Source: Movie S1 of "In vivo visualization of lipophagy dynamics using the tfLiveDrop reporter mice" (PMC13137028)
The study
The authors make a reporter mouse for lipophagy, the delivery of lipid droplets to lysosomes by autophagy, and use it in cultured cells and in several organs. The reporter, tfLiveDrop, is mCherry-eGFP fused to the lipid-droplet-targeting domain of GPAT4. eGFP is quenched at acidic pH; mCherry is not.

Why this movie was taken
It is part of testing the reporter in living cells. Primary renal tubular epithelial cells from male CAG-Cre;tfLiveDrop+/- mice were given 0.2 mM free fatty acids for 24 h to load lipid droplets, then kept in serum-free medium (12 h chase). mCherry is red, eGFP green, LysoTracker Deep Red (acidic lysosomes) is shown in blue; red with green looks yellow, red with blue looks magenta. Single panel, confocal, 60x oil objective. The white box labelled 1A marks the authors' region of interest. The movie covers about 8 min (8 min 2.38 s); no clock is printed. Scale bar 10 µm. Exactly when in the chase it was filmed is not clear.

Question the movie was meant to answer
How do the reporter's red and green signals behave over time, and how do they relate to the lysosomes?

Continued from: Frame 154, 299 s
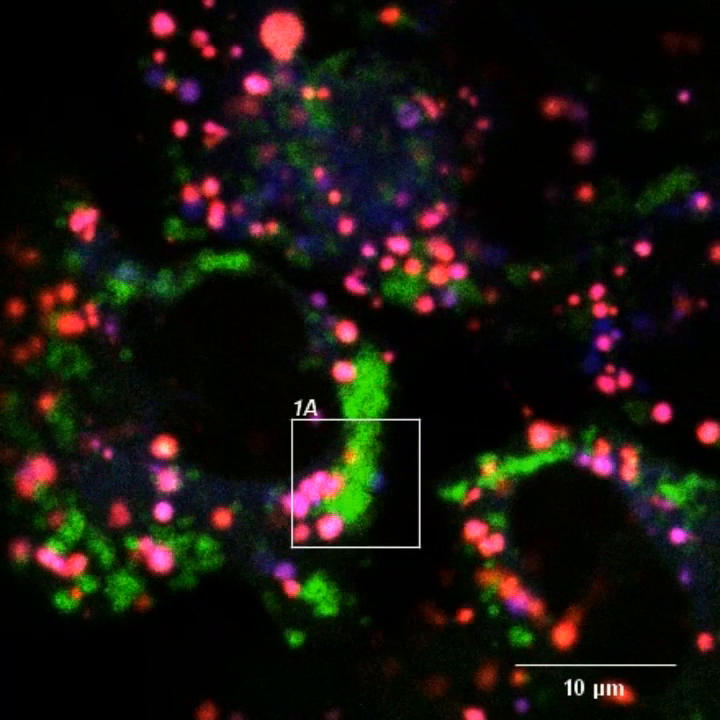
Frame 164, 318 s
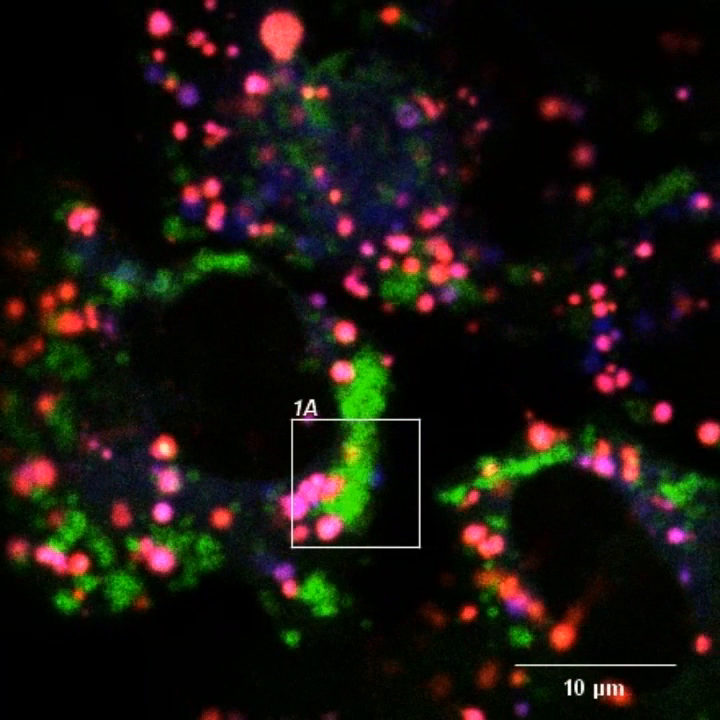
Over these 19 s the system mostly holds steady, and the second spot carrying both fluorophores in 1A moves away from an acid-quenching signature. It stays within about 0.3 µm on the cluster's inner edge, but its mCherry fades relative to eGFP. Acidification would do the reverse, so the likelier cause is a small mCherry body slipping partly out of plane or behind droplets, which favours overlap over a maturing autophagic intermediate. The adjoining lysosomes keep their lobes and the rim where both signals overlap, so what remains at that contact is not being visibly quenched.

By the second dark oval, the eGFP patch I called isolated flattens and now nearly lines up with the droplet strip, while the nearby spot with both signals shifts about 0.3 µm toward the strip. This probably reflects droplets repacking in a thin layer of cytoplasm around the nucleus; coalescence is not shown. The mCherry body still touches the patch, prolonging that contact without loss of eGFP.

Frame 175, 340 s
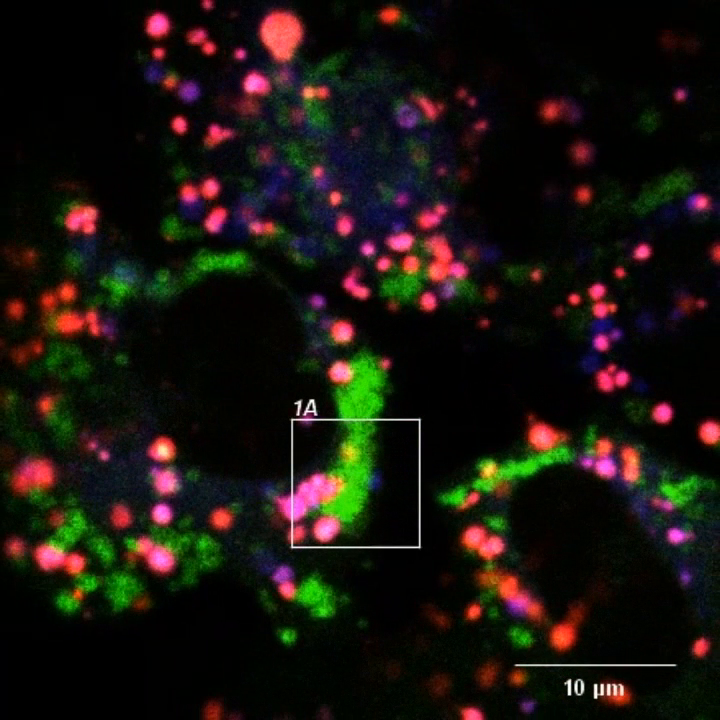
The droplets and lysosomes in 1A again move as a unit, drifting about 0.2 µm toward the large dark oval with their contacts intact. The second spot carrying both fluorophores rides along, its mCherry and eGFP now about equally bright because eGFP has risen slightly. The lysosomes keep their lobes, and the rim where both signals overlap widens a little, so prolonged contact still brings no visible quenching.

At the second dark oval, the pointed mCherry body loses the faint far end of its extension, leaving a shorter, blunter piece. A membrane tubule drawing back once pulling eases would look like this, as would an adjoining body slipping out of plane.

Among the droplets at the lower left, an elongated mCherry- and LysoTracker-positive group becomes rounder, with its neighbour still distinct. Lysosomes may have fused, but closer stacking is as likely, and either would be lysosome–lysosome rearrangement rather than droplet uptake.

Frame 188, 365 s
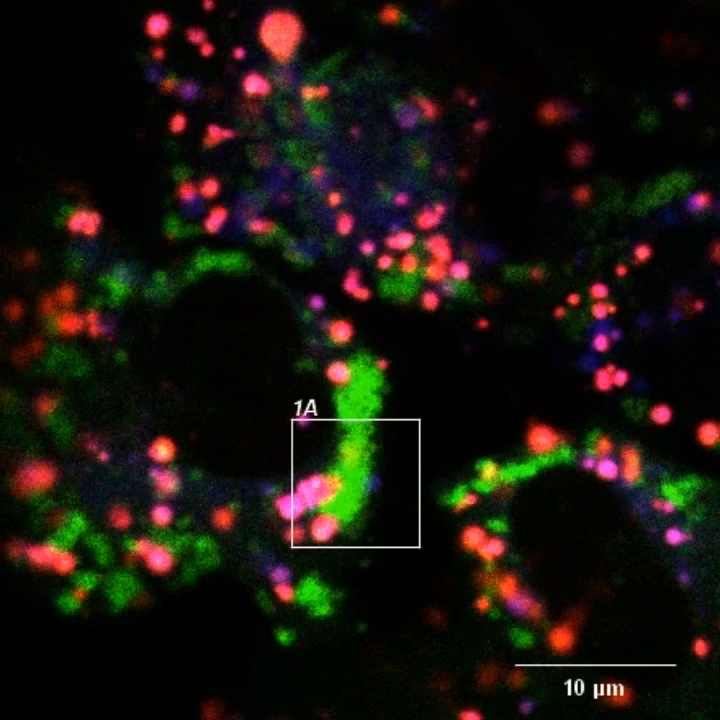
Lysosome-like bodies among the lower-left droplets rearrange by contact: the group that had rounded up stretches out again, its near neighbour moves about 0.6 µm closer, and the gap to a body on its other side closes, leaving a short chain. Such quick reversal makes the lysosome fusion I raised at 340 s less likely and favours repacking. LysoTracker weakens there while mCherry persists, which fits a focal shift or dye bleaching better than lost acidity. The adjacent droplets keep their eGFP.

Beside the large dark oval, a small LysoTracker-positive spot becomes distinguishable at the shoulder of an mCherry-rich body, which also looks paler. This is probably a neighbouring lysosome sliding into view; budding is not shown.

In 1A, the end lysosome against the droplets shows more eGFP and clearly less LysoTracker, and the overlapping rim widens. That is the reverse of quenching and probably reflects droplets moving over it as the plane shifts. The second spot loses much of its mCherry while staying within about 0.2 µm, which further supports overlap with an mCherry body leaving the plane. The lysosomes keep their contact and lobes, and no new delivery is seen.

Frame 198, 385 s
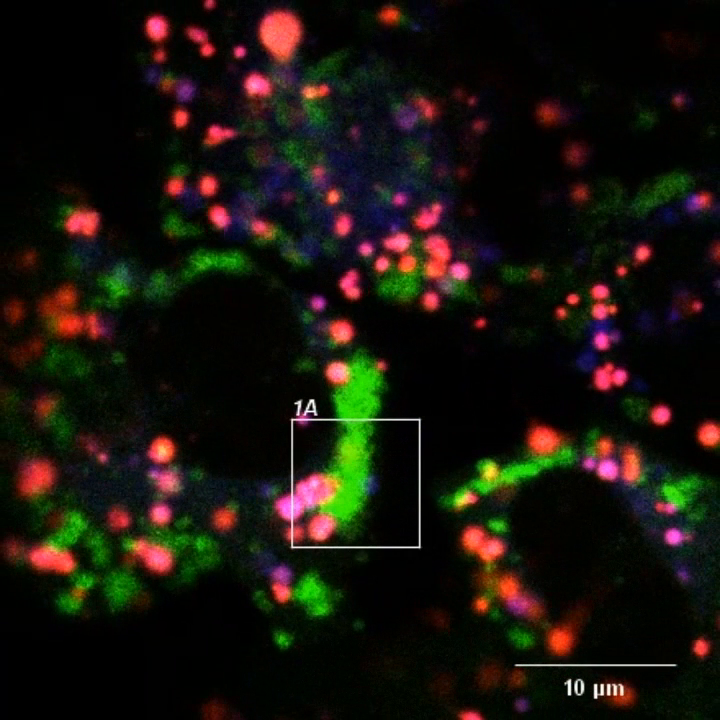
Lysosome-like bodies above the large dark oval break and remake contacts, while the droplets mostly hold their place. In a touching or nearly touching mCherry-rich pair, one partner moves about 0.7 µm away, leaving a clear gap. The other hardly moves and no bridge joins them, so separation by a motor tug or crowding is likelier than fission. Nearby, a three-lobed group repacks from a curve into a compact triangle with its lobes still distinct. The image refreshes only once, so speeds cannot be read.

Among the lower-left droplets, the chain from 365 s partly opens and its main group shortens again, further supporting reversible repacking over fusion.

By the second dark oval, the mCherry body touching the eGFP patch now shows more overlap of the two signals. Droplet and lysosome probably stack more closely there; quenching would have reduced eGFP.

In 1A, the second spot carrying both fluorophores stays within about 0.2 µm with weak mCherry, and the adjoining lysosomes keep their contacts and lobes, so no new delivery is seen.

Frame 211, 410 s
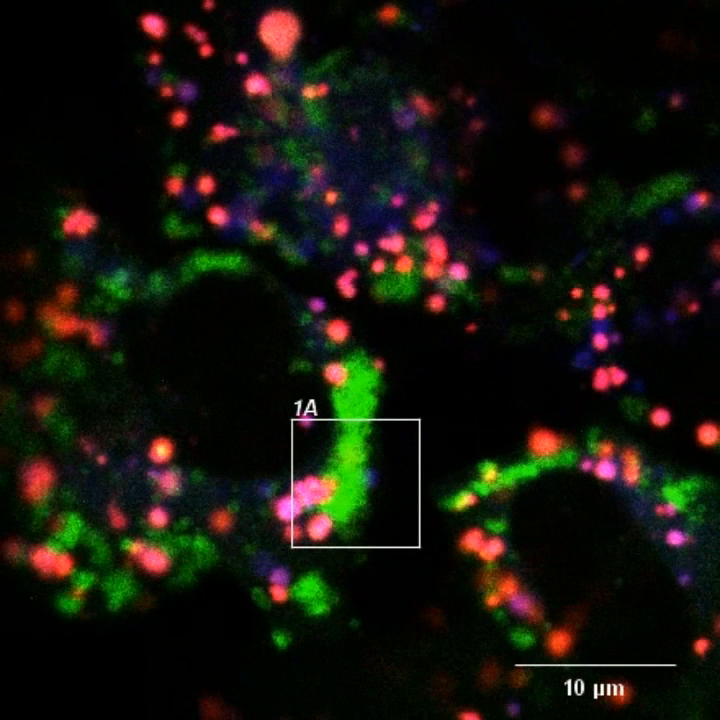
The contacts between droplets and lysosomes persist while the reporter stays neutral on the droplets. In 1A, the cluster's drift toward the large dark oval slows to about 0.1–0.2 µm over 25 s, with the lysosomes still touching it. The second spot carrying both fluorophores has lost so much mCherry that it nearly blends into the droplets. This extends the trend away from acid quenching and fits an mCherry body slipping out of plane.

By the second dark oval, about four-fifths of the mCherry body now overlaps the eGFP patch, and the overlap keeps its eGFP, so closer stacking still fits better than delivery.

Free bodies move more. Below that oval, a small mCherry body shifts about 0.7 µm to touch its neighbour. The small mCherry spot between the cells shifts by a similar distance and looks stretched, perhaps because it moved during the scan. Above 1A, one mCherry-rich body moves opposite to its drifting group, so the shared motion there does not bind every member. No droplet uptake is visible.

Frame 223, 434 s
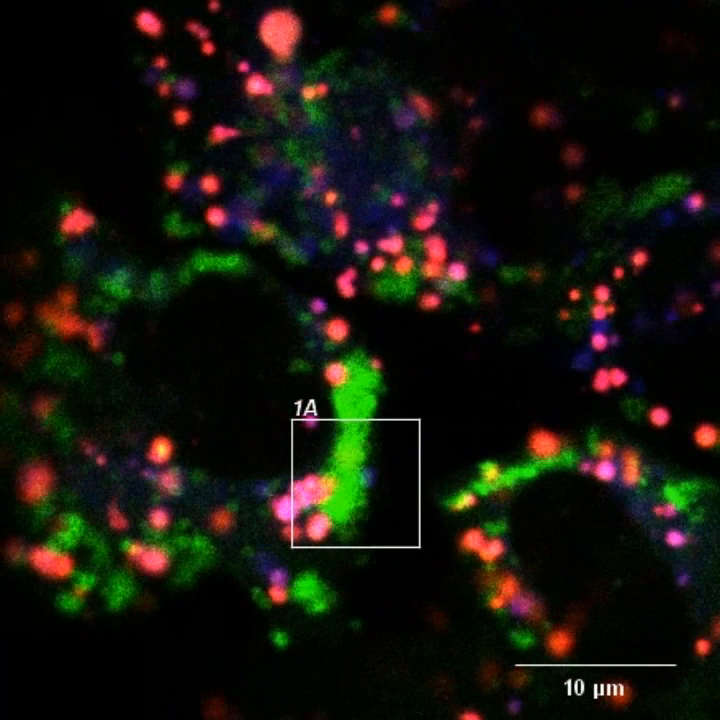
The droplet–lysosome contacts are now steady, and the reporter on the droplets stays unquenched. In 1A, the lysosomes keep their lobes and their overlapping rim, shifting only about 0.1 µm, and the second spot carrying both fluorophores remains hard to tell from the droplets. By the second dark oval, the mCherry body still lies over the eGFP patch without loss of eGFP, so prolonged overlap has not become visible delivery.

Beyond the second dark oval, in the upper part of that region, an mCherry body that sat beside a LysoTracker-positive one shifts about 0.4 µm, and their signals now largely coincide. Stacking or docking of two lysosomes would do this; it does not show that the mCherry body has just acidified, as it already had little eGFP.

In the lower-left droplet area, the lobes of an mCherry-rich group merge into a smoother, elongated outline. Fusion is possible, but earlier groups there repacked reversibly, so closer packing is likelier.

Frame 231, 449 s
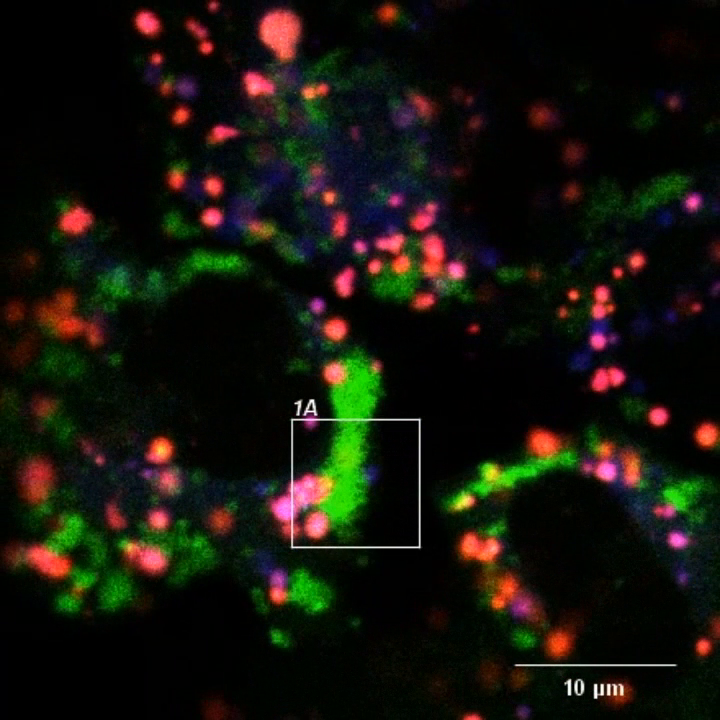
The droplets and lysosomes mostly hold their arrangement over these 15 s, and reporter delivery is still not visible. In 1A, the drift toward the large dark oval has nearly stopped, at less than 0.1 µm, and the lysosomes keep their lobes and their overlapping rim. The LysoTracker-positive structure at the cluster's outer edge also stays, carrying little mCherry, so it is acidic but shows no sign of having received reporter. By the second dark oval, the mCherry body still overlaps the eGFP patch without loss of eGFP.

Small rearrangements continue among the mCherry-rich bodies. Beside the second dark oval, one partner of a touching pair swings about 0.4 µm around the other without separating, as two adherent or crowded lysosomes might. Above 1A, a body beneath a droplet patch shifts by a similar distance and looks longer, perhaps pulled by a motor or overlapped by a neighbour. Beyond the second oval, the mCherry and LysoTracker signals that came together at 434 s still coincide, so that association is more than momentary, though stacking remains possible.

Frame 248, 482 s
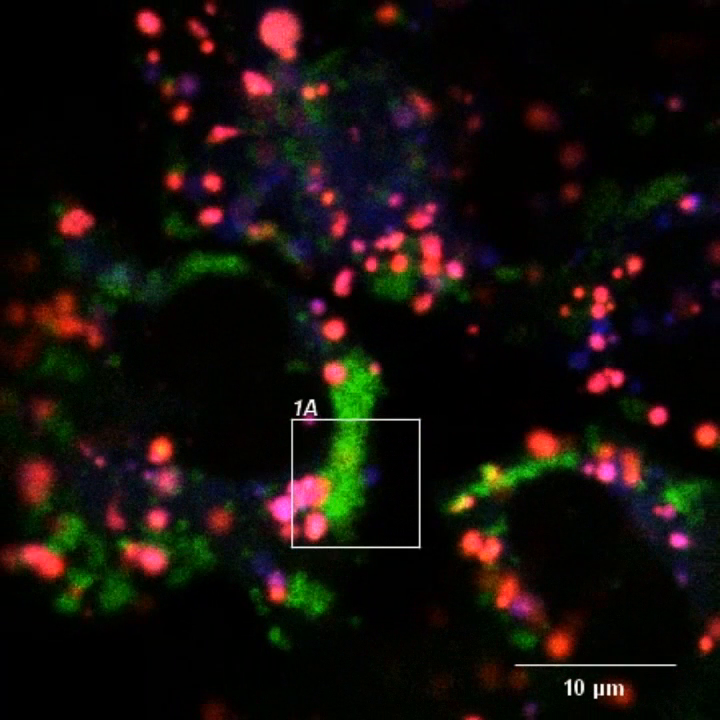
All eGFP in the field drops abruptly in the last image, by about a quarter, in 1A, in distant droplets and even in the faint eGFP of mCherry-rich bodies, while mCherry and LysoTracker hardly change. Lysosomal delivery would act droplet by droplet, and neither LysoTracker nor a new mCherry-only body appears in the thinned cluster. Lipolysis would not strike every droplet at once, bleaching would have been gradual, and a focus change should also have altered mCherry. A change in eGFP excitation or detection is therefore likelier, so the dimming says nothing about droplet turnover. The adjoining lysosomes keep their contacts, lobes and overlapping rim.

Beside the second dark oval, two small mCherry bodies now look like one elongated body; stacking could produce this as well as fusion. By the same oval, the mCherry body still overlaps the eGFP patch. The ~3 µm body now shows a distinct small mCherry lobe at its drawn-out pole, a bud or a docked neighbour.

Over about 8 min, the movie shows lasting droplet–lysosome contacts and separate neutral and acidic reporter pools. The one candidate conversion is the spot that docked on the 1A lysosomes and vanished between 256 and 273 s.

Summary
These tubule cells keep stored fatty acid in lipid droplets while separate acidic lysosomes hold mCherry reporter from earlier delivery, presumably by lipophagy. At 0 s both pools are present: droplets bright in eGFP, and mCherry-rich bodies with little eGFP, many LysoTracker-positive. Over 8 min the lysosomes jostle, make occasional micrometre-scale shifts (notably 164–184 s) and repack reversibly (340–385 s), whereas the droplets mostly stay clustered. In 1A, droplets and the lysosomes touching them move together toward the large dark oval, 2–3 µm in all at about 0.3 µm per minute, slowing after about 390 s. A spot carrying both fluorophores moves inward through the droplets, docks on these lysosomes at 256 s with eGFP still bright, and by 273 s is gone as a separate body. A second dual-signal spot is a different, faint mCherry body that slides onto the droplets from 273 s and fades by about 410 s. A rim with both signals then widens on the end lysosome and still carries eGFP at the end. The eGFP drop at 482 s is field-wide and spares mCherry, so it is probably an imaging change.

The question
The movie answers this partly. Where the signals sit is clear: eGFP marks droplet clusters, while mCherry without much eGFP marks bodies of which about 60% are clearly LysoTracker-positive, as expected for reporter in acidic lysosomes. That share holds to about 330 s and falls to about a third by 449 s. How the signals change rests on one candidate: in 1A a droplet-associated spot with both signals meets an acidic, mCherry-rich lysosome and its eGFP is lost there between 256 and 273 s. The authors' legend describes such a transition in 1A, and the sequence fits fusion and quenching. It remains unproven, because the loss falls between two images, any mCherry gain is hidden by saturation, slipping out of plane would look similar, and the later rim could be the same spot still unquenched. Other contacts last for minutes without eGFP loss: in 1A from 0 to 482 s, and by the second dark oval from about 385 s. Single-plane imaging, with updates about 20 s apart, could miss other deliveries.

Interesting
Droplets and lysosomes in 1A travel together while many distant organelles shift less. Contact is well supported; tethering is a guess, since nuclear movement or retraction of the cell edge could carry both. Nuclear, membrane and microtubule markers, with nocodazole or tether knockdown, would separate these.

LysoTracker fades unevenly: the ~3 µm body loses more than half of it by 234 s, when the typical body has lost almost none, and small bodies near the second dark oval keep theirs to 482 s. This could reflect dye loss or a modest pH rise too small to restore eGFP; later fading in many bodies could include bleaching or focus. One body in the row beside the large dark oval gains eGFP while LysoTracker-positive (21–234 s) and keeps most of it as LysoTracker falls (to 449 s), perhaps a droplet lying against it. Ratiometric pH imaging, lower-dose imaging and bafilomycin controls would test these.

The ~3 µm body, round at 0 s, is pear-shaped by about 120 s and has a small mCherry lobe by 482 s. It could be extending membrane for lysosome reformation, which in starved kidney cells proceeds by tubules drawn from autolysosomes (PMC6697732), or a neighbour could be docking. I am fairly sure of the shape, but not the cause. LAMP1 labelling, fast z-stacks and photobleaching of the lobe would distinguish them.

